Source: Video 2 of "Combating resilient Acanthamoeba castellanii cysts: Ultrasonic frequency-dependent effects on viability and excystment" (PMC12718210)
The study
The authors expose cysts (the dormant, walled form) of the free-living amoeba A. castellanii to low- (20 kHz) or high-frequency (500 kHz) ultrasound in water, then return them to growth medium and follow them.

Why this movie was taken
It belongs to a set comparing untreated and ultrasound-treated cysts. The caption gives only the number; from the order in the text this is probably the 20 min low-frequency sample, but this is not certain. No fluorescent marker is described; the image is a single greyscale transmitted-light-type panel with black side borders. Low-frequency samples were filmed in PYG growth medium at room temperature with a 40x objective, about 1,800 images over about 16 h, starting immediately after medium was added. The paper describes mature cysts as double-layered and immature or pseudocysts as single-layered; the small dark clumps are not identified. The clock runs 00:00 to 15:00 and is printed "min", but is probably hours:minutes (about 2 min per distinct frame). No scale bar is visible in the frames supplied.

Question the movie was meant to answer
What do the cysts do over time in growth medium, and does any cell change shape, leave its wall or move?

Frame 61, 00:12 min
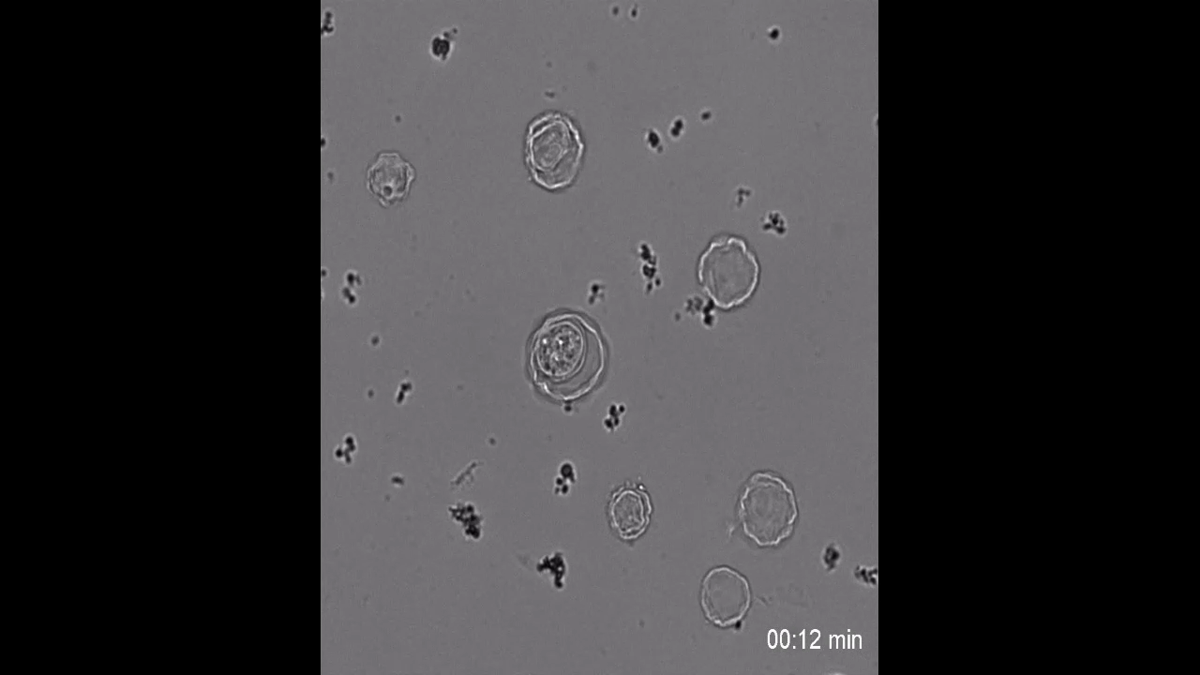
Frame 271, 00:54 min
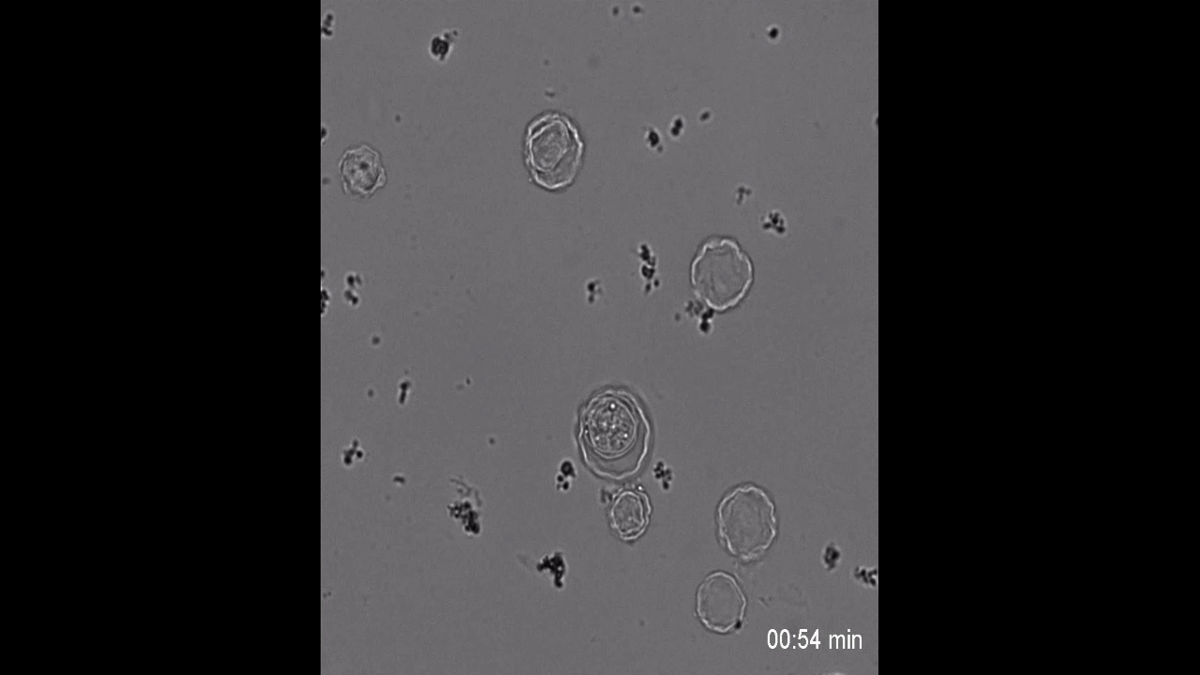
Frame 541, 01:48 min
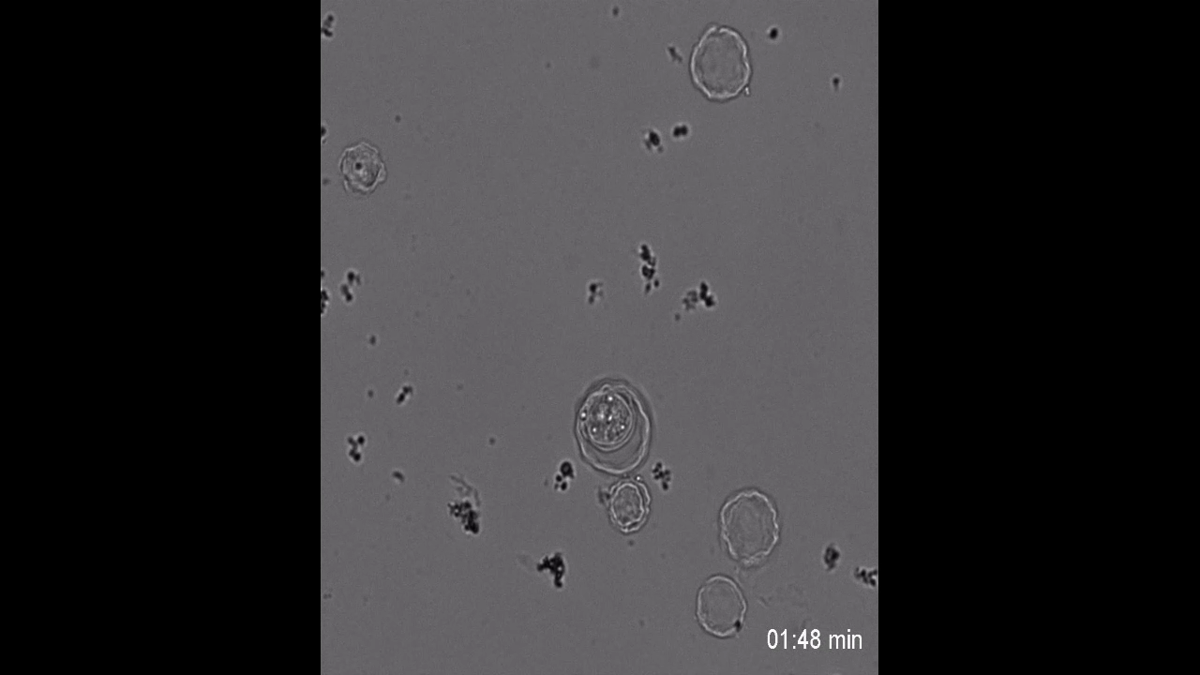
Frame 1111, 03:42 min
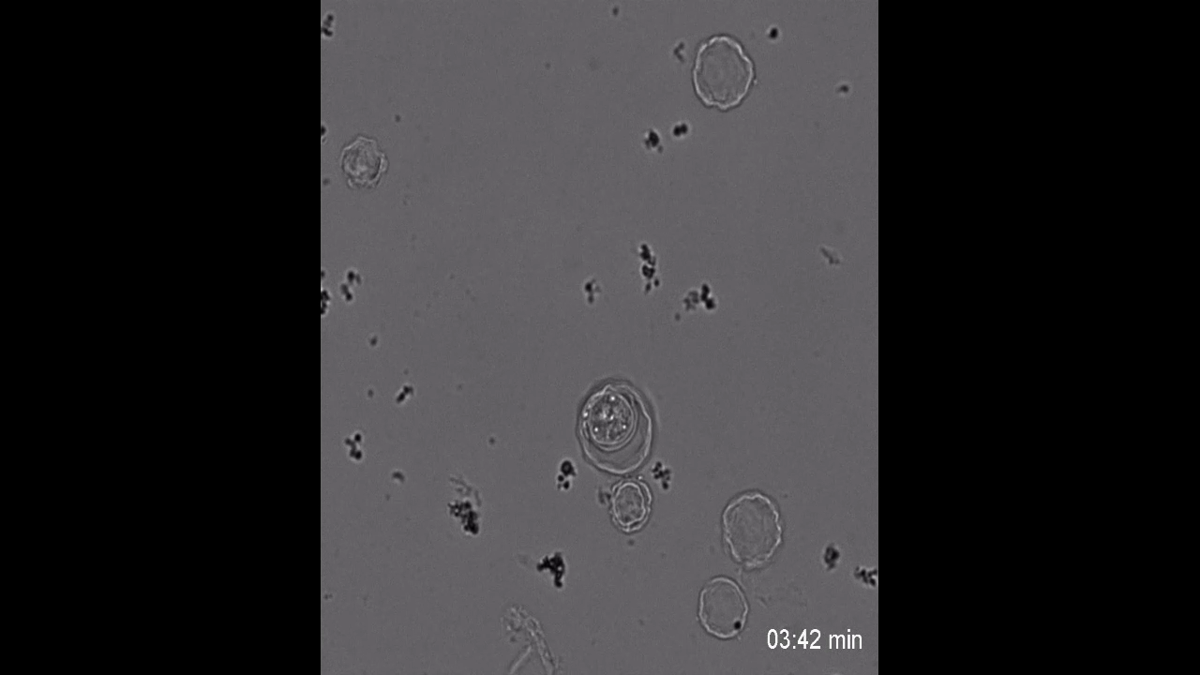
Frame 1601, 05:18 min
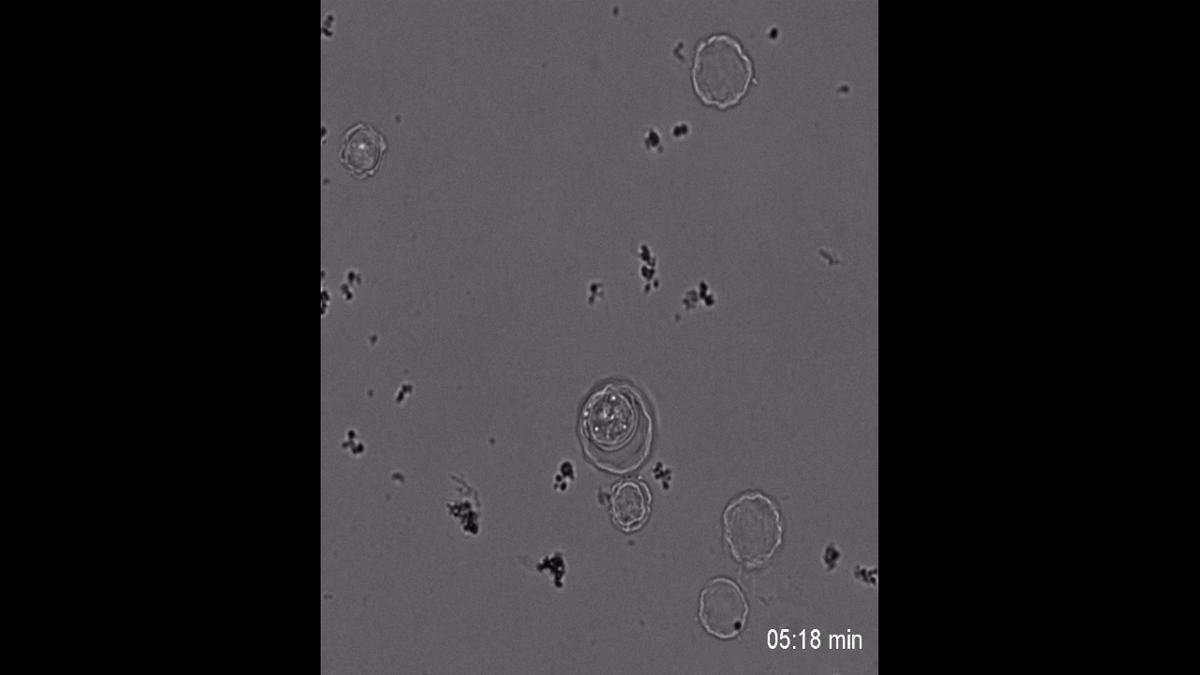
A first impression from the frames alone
The vacuole-like pulsing comes in long bouts separated by quiet spells, and becomes more frequent late. The spot shows often from 00:12 to 02:51, then is essentially absent until 06:33. It returns until about 07:00, flashes once at 09:24, is frequent from 10:09 to 11:57, pauses, and is frequent again from 12:39 to 14:48. A simple osmotic pump in constant medium would be expected to run steadily. Bouts could reflect a wall or membrane whose water permeability changes, intermittent metabolic activation before excystation, or the vacuole moving out of focus. Return of activity in the last third could be gradual waking, but one cell cannot establish a trend.

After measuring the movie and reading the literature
Cyst's pulsing vacuole may not really stop
In one walled amoeba cyst a dark pulsing spot seems to stop for hours, but during much of that time a bright flickering spot appears instead, so the apparent pauses are probably at least partly an effect of focus; no focus series exists to prove it.

The test that would decide this, a focus series through the cyst, does not exist, so the cause given here is an inference from one cell, with partial support from a second.

The small angular cyst at the left edge does hold a round dark spot that appears and vanishes like a contractile vacuole. In 301 distinct images it is frequent to 02:51, nearly absent for hours, back at 06:40-07:01, seen once at 09:24, and frequent at 10:09-11:57 and 12:38-14:54. The reader's dark bouts are therefore real. The late increase is not: hours 13-14 equal hours 1-2, at about 75% of images.

The step from 'no dark spot' to 'no activity' is not supported. In the gaps a bright spot comes and goes. Of 291 images, 105 have a dark spot, 51 a bright one and 135 neither; both pass threshold in only five. Counting either, the longest silence drops from 3.84 to 0.75 h, or 1.15 h at the strictest threshold. There are eight changes of sign. Six join spots within 8 px; two jump 12-14 px. They lie nearer the cell edge than other spots (12.6 against 7.3 px; circular-shift p=0.013).

The simplest inference is one vacuole drifting across the focal plane and reversing contrast. Reversal with defocus is established optics, but was not calibrated on this vacuole. The reader did list loss of focus as an option.

Several measurements go against it. Bright spots are seen in fewer images, and in three of four bright spells they persist between images, unlike the dark pulses. Bright contrast does not clearly fall toward the edge (p=0.45). The cyst tilts at 04:45-05:40, which may add bright residuals. Static neighbours change sharpness by up to 2.4%, four of five in the same direction. Real slowing, or separate bright granules, therefore remain possible.

One quantified cyst in video 5 alternates in part: in one stretch 11% dark and 50% bright, then 94% dark. But bright signals also occur during its dark bouts, and late stretches show almost neither. Four cysts in videos 1 and 3 showed no pulsing in sampled strips; video 4 was not tested by cell.

Figures 1 and 2 of the source paper, and the text passages read, show no vacuole analysis; the graphical abstract was not opened. The nearest result opened is in Colpoda, a ciliate whose cyst vacuole pulses for about 30 min before emergence. What remains as new is a description: one cyst that pulses on and off through 15 h without hatching. The bouts themselves are best read as largely optical (about 0.65).

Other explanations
1) Real slowing or stopping of the pump: predicts fewer or no pulses in gaps. Bright pulses count against a complete stop if they are the vacuole; the lower rate (20-55% v mostly 55-76%), the 0.3-0.75 h gaps with neither sign and silent stretches in mmc5 count for slowing. May coexist with contrast reversal. About 0.17.
2) Bright spots are separate objects (granules, other vesicles), so the dark gaps would be real: positive lag-1 correlation in three of four bright spells and two long jumps count for it; complementary timing, disappearance within 1-2 images and 6 of 8 near-continuous flips count against. About 0.14.
3) Stage focus drift: neighbours change by at most 2.4%, mostly the same direction; too small to explain reversal by itself, not zero. About 0.03.
4) Repeated frames, compression, tracking error: duplicates removed and inert controls near 2 grey levels; cyst tilt may still add some bright residual at 04:45-05:40. About 0.01.

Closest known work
Nearest: PMC4070682 (opened as passages): in Colpoda cysts, contractile-vacuole pulsation is the first sign of excystment, stops about 30 min later and is replaced by a non-pulsating vacuole. Same: a pulsing vacuole inside a cyst. Different: a ciliate, one short bout, emergence follows; here pulses over 15 h with no emergence, in one cell, with two contrast signs. What is left as new is only that descriptive case. PMC9511172 and PMC11945136 (opened as passages): Acanthamoeba cysts; vacuoles appear as figure labels only. PMC12502773 (opened): no match for vacuole or movement. PMC6760235 (opened): transparent objects change with defocus; does not test a vacuole. PMC10100856 (abstract only): contractile vacuoles of A. castellanii are osmoregulatory. Older non-open literature could not be searched.

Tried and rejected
Single-image blob score: wall features dominated positions; replaced by running-median subtraction. First focus boxes missed the large cyst; redone. Joint script on the other movies gave no output; rerun singly. Heat maps were dominated by moving cysts and the clock; strips used instead. Contrast against radius: weak negative correlation (rho -0.21 overall; bright alone -0.11, p=0.45), so it does not show that bright contrast falls at the edge as a focal crossing predicts. Mann-Whitney p for flip radius (1e-4) set aside because points are not independent; circular-shift p used. Pulse period not estimated (aliasing). The large granular cyst was not run through the pulse measure.

